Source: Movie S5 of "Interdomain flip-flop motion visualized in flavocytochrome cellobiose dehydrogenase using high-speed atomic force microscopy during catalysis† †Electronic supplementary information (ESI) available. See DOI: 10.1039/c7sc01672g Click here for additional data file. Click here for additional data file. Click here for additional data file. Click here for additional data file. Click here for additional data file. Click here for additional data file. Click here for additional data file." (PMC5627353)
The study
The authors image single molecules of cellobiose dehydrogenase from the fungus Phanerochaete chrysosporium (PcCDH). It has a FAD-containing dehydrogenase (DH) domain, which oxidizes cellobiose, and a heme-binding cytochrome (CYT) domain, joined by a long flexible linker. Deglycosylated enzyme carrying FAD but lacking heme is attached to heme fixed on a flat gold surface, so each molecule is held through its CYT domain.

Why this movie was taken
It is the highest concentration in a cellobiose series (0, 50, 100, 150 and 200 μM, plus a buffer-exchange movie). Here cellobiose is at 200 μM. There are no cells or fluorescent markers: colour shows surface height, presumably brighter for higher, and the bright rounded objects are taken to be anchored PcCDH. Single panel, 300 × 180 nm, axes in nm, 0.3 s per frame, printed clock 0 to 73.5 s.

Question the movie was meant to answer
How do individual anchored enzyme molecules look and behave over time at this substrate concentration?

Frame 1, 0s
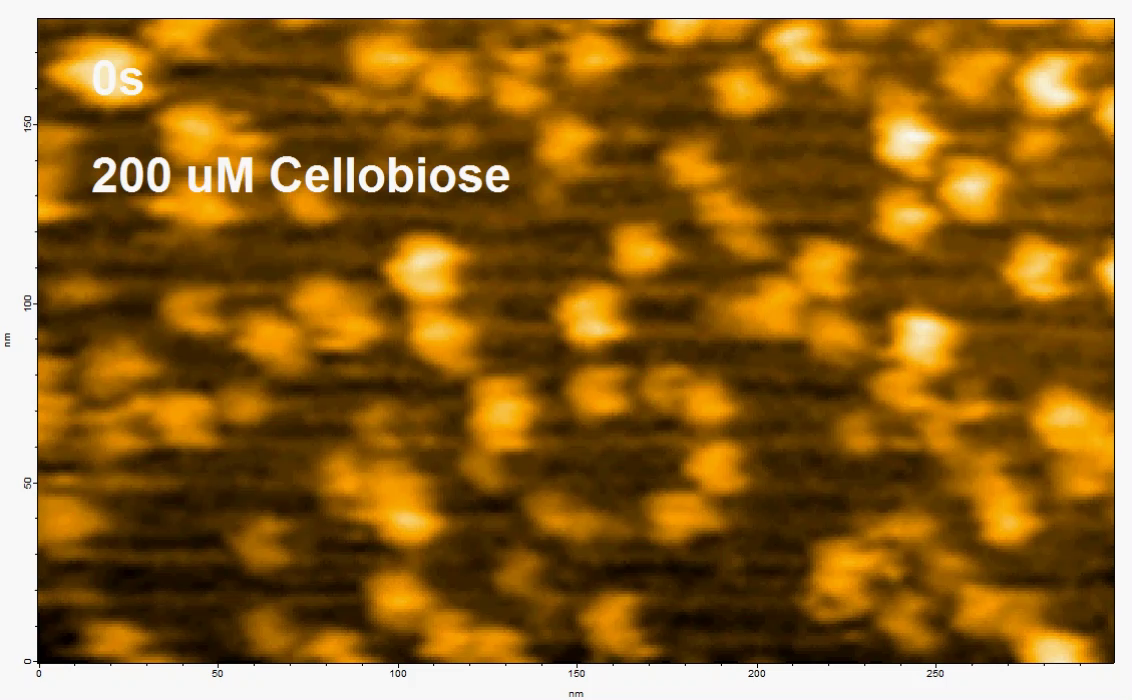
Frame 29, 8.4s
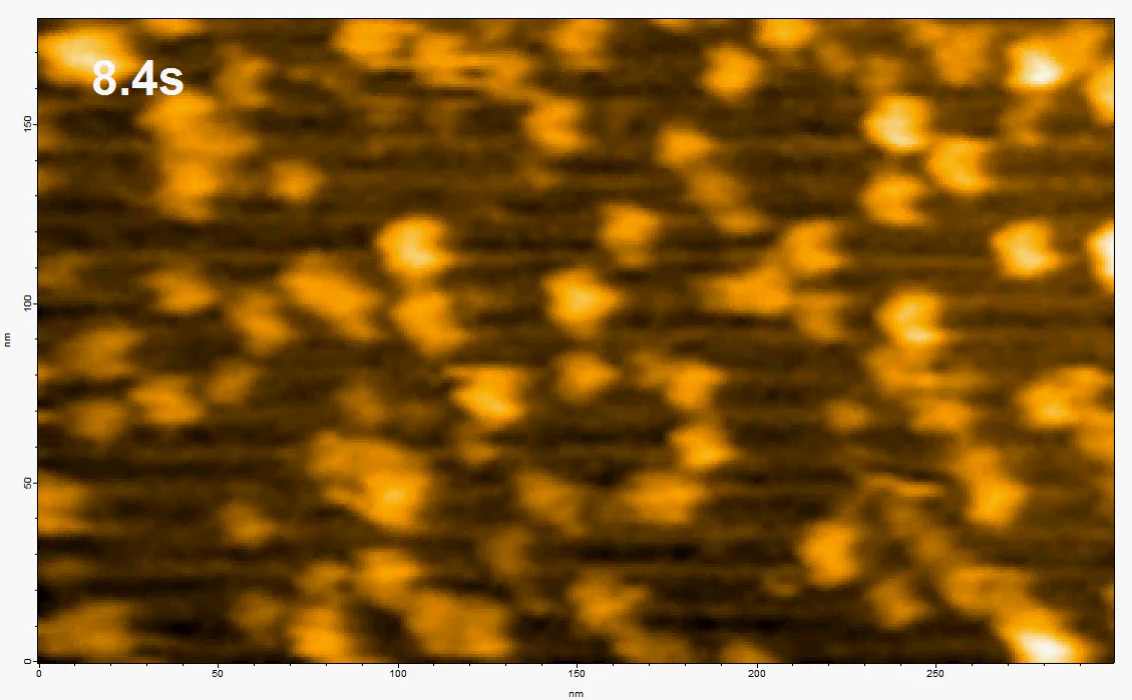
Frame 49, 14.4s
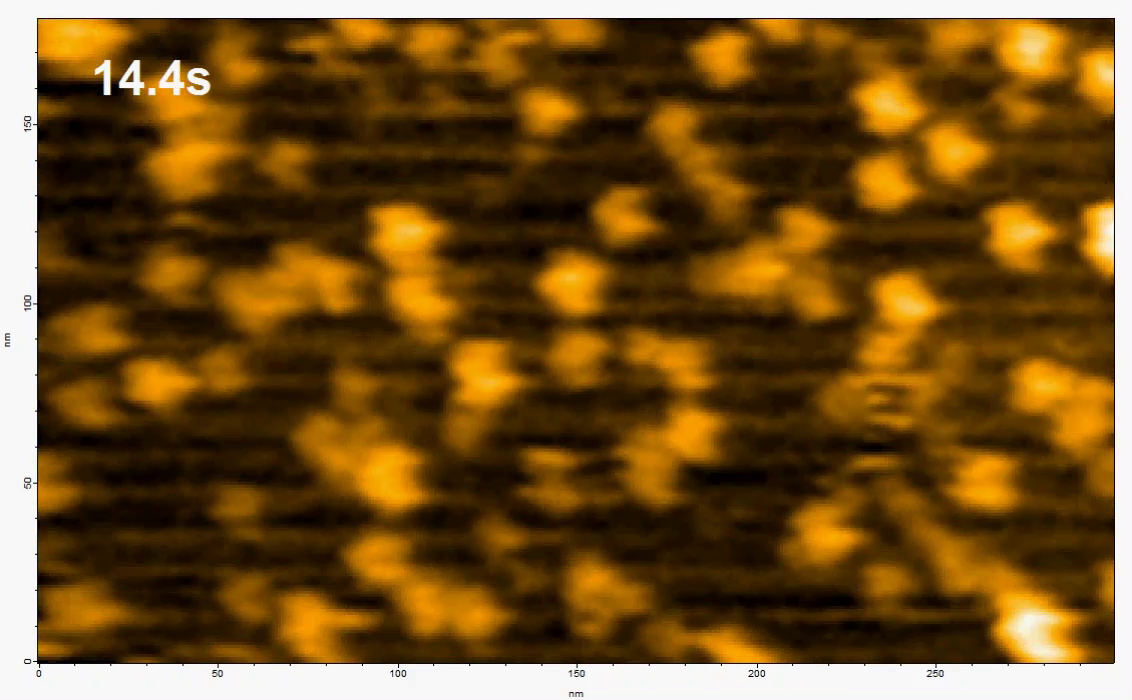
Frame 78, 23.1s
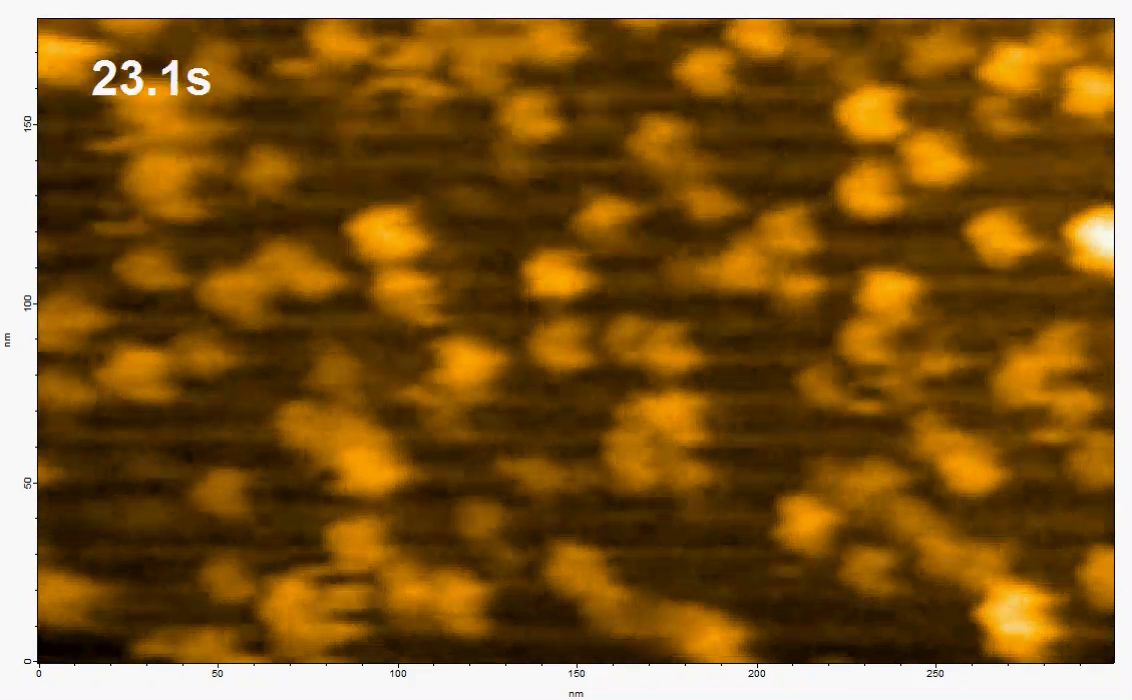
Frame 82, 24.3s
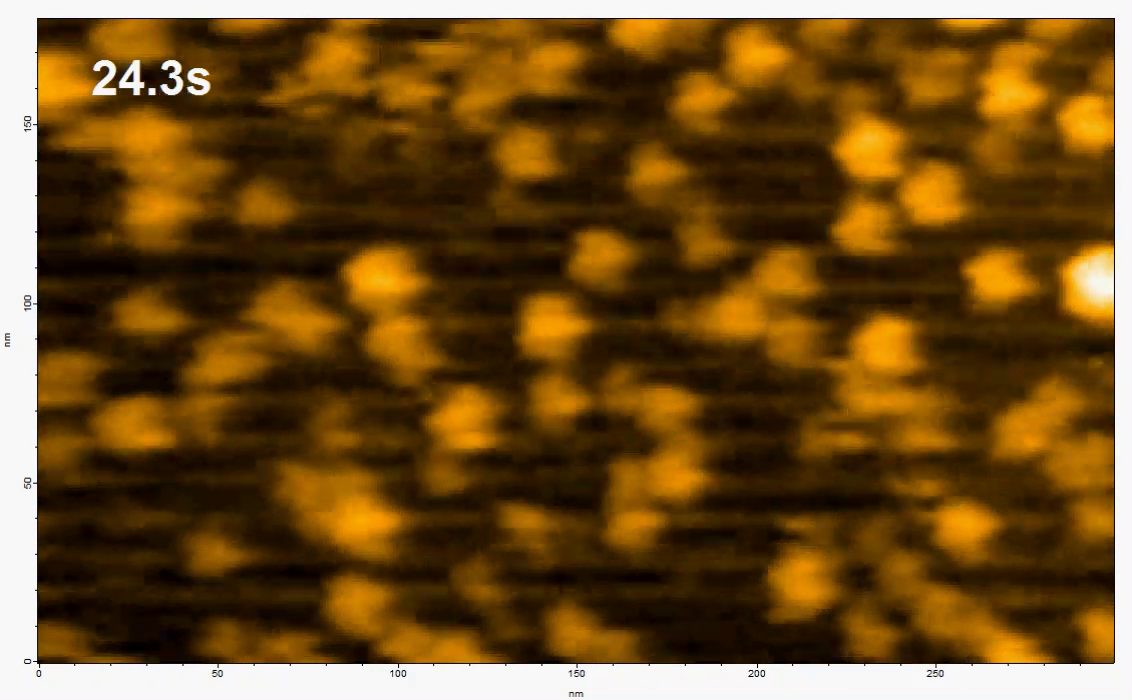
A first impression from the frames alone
Mobility rises far more steeply with cellobiose than active-site binding should. The notes report about 4% of protein area changing strongly between frames here, 3% at 150 μM, 0.4% at 100 μM, and almost none at 0 or 50 μM or after buffer exchange. With a solution Km of about 40–110 μM, simple saturation predicts roughly 48–71% at 100 μM and 65–83% at 200 μM, less than a 1.5-fold difference, not about tenfold. Half or nearly half of the active sites could already be occupied at 50 μM, where almost nothing moves. If real, the motion is not a direct readout of occupancy. It might need repeated turnover, a second weaker binding event, weakened DH–CYT or DH–surface contact, or a threshold in how fast the tip can detect motion. The noisier background at 150 and 200 μM is the main competing explanation.

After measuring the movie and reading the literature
Jump in enzyme motion coincides with changed patch
Anchored enzyme molecules move clearly more in the 150 and 200 µM sugar movies than in the 0, 50 and 100 µM ones, but no patch of surface was filmed on both sides of that jump, so the movies cannot show whether motion rises more steeply than sugar binding.

Each enzyme is held on gold by its cytochrome domain. The question is whether swinging of the free dehydrogenase domain rises with cellobiose faster than filling of its active site can explain. The needed test, one patch followed across the 100-150 µM step, was never filmed, nor was an inert sugar or inactive mutant. That limits everything below.

The motion itself is seen. Mobile objects number 1/40 at 0 µM, 0/39 and 1/38 at 50 µM, 3/45 at 100 µM, 13/44 at 150 µM, 11-13 of 39-45 at 200 µM and 0/63 after wash. Changing protein area is 0.30% at 100 µM and 2.95% at 200 µM, against 0.11% in bare background. It sits in crescents beside stable objects, recurring in the 150 and 200 µM movies. Noise and line jitter added to still movies can copy the small changes and much of the mean square, but not the large changes.

The steepness is uncertain. The ratio of 200 to 100 µM runs from 3.2 (raw mean square) to 16 (high threshold); with background subtracted it is 4-11. A large rise is therefore present, but across patches: 0 and 50 µM share one, 150 and 200 µM another, and neither 100 µM nor wash matches any movie above a mirrored-image null. Between 150 and 200 µM, on shared objects (n = 38), motion rises 1.24-fold, or 1.25-1.48-fold with background subtracted, while the share of mobile objects is flat. Simple saturation predicts 1.05-1.12-fold with the first reader's Km, which I could not verify.

Several results speak for the first reader. On one patch, 0 to 50 µM brings no rise in 46 objects, although 31-56% of sites should be filled. Changing patch from 50 to 100 µM brought almost no jump, so a new patch does not by itself create motion. And 50 µM tiles do not overlap those at 150 or 200 µM, though tiles at 0 µM and two of fifteen at 100 µM do.

The authors plot the dose dependence: mean correlation is flat to 50 µM, then falls almost linearly to 200 µM, called gradual. In what I read they neither compare it with binding nor mention the changed fields.

Conclusion: dose-linked motion is confirmed and already published. A response steeper than occupancy is neither shown nor excluded, because dose and patch change together at the step. The cause, and whether the moving part is the dehydrogenase domain or loosely held enzyme, is untested here.

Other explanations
1. Genuine onset or cooperative rise of motion (sustained turnover, weaker second binding, loosened DH-CYT or DH-surface contact), about 30%. For: flat same-patch 0-50 µM; points b and c above; the paper's mean CC also lags, then rises without saturating. Against: no same-patch crossing; share of mobile objects flat at 150-200 µM. Mechanism wholly untested.
2. Noise or tip wear as sole cause, about 5%. For: background sd 0.066 H against 0.042 H; noise plus jitter copies the low-threshold and mean-square values. Against: large changes are not copied, background exceedance is 0.11% against 2.95%, and the crescents recur at fixed places.
3. Loosely held or newly landed free enzyme rather than tethered DH domains, about 10% as main cause. For: protein area 17-24% at 0-100 µM against 26-29% at 150-200 µM; enzyme added to the chamber at 50 nM, with no wash mentioned in the Methods passage. Against: recurrence around the same stable objects; tile crowding correlates only weakly with motion. Identity of the moving part cannot be seen.
4. Detection limit: swings too fast or too rare to register at low dose. Not testable at 0.3 s per frame.

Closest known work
PMC5627353 (source, opened): nearest and same data; reports and plots dose-dependent motion. Left as new: only the re-analysis that the doses fall on at least two unmatched patches and that 0-50 µM on one patch is flat.
PMC4676925 (opened by keyword): inter-domain electron transfer in CDH, pH and cations; no substrate-dose motion in the passage returned.
PMC7789494 (opened by keyword): PcCDH kinetics; no cellobiose Km in the passages returned, so 40-110 µM is the first reader's figure and unverified.
PMC10278072 (opened by keyword): CDH linker and electron transfer; no match for AFM or Harada.
PMC4507011, PMC3763376 (abstracts only): CDH open and closed structures; redox-linked domain motion in P450 reductase.
Searches 30-32, 36, 37 found no other HS-AFM titration of CDH.

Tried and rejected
Whole-frame and per-object CC, thresholds 0.2-0.6 H, lags 1, 3, 10, three time windows, 60 nm tiles: 150 and 200 µM rank highest in the area statistics throughout, though at lag 10 the 0 µM value climbs to 3.9% (150: 4.9, 200: 8.8), which is probably drift. The order of 150 and 200 µM is not stable: by per-object CC they are equal or reversed. My earlier claim that the step is only threefold without a threshold was dropped: background-subtracted mean square rises 4-11-fold. Noise as sole cause: rejected on large changes and location, not on mean square. Crowding as sole cause: tile correlation 0.17, 0.44 and -0.18 at 150, 200 and 100 µM. First alignment script failed and was rewritten. Isolated spikes at some field jumps remain in the averages of a check.

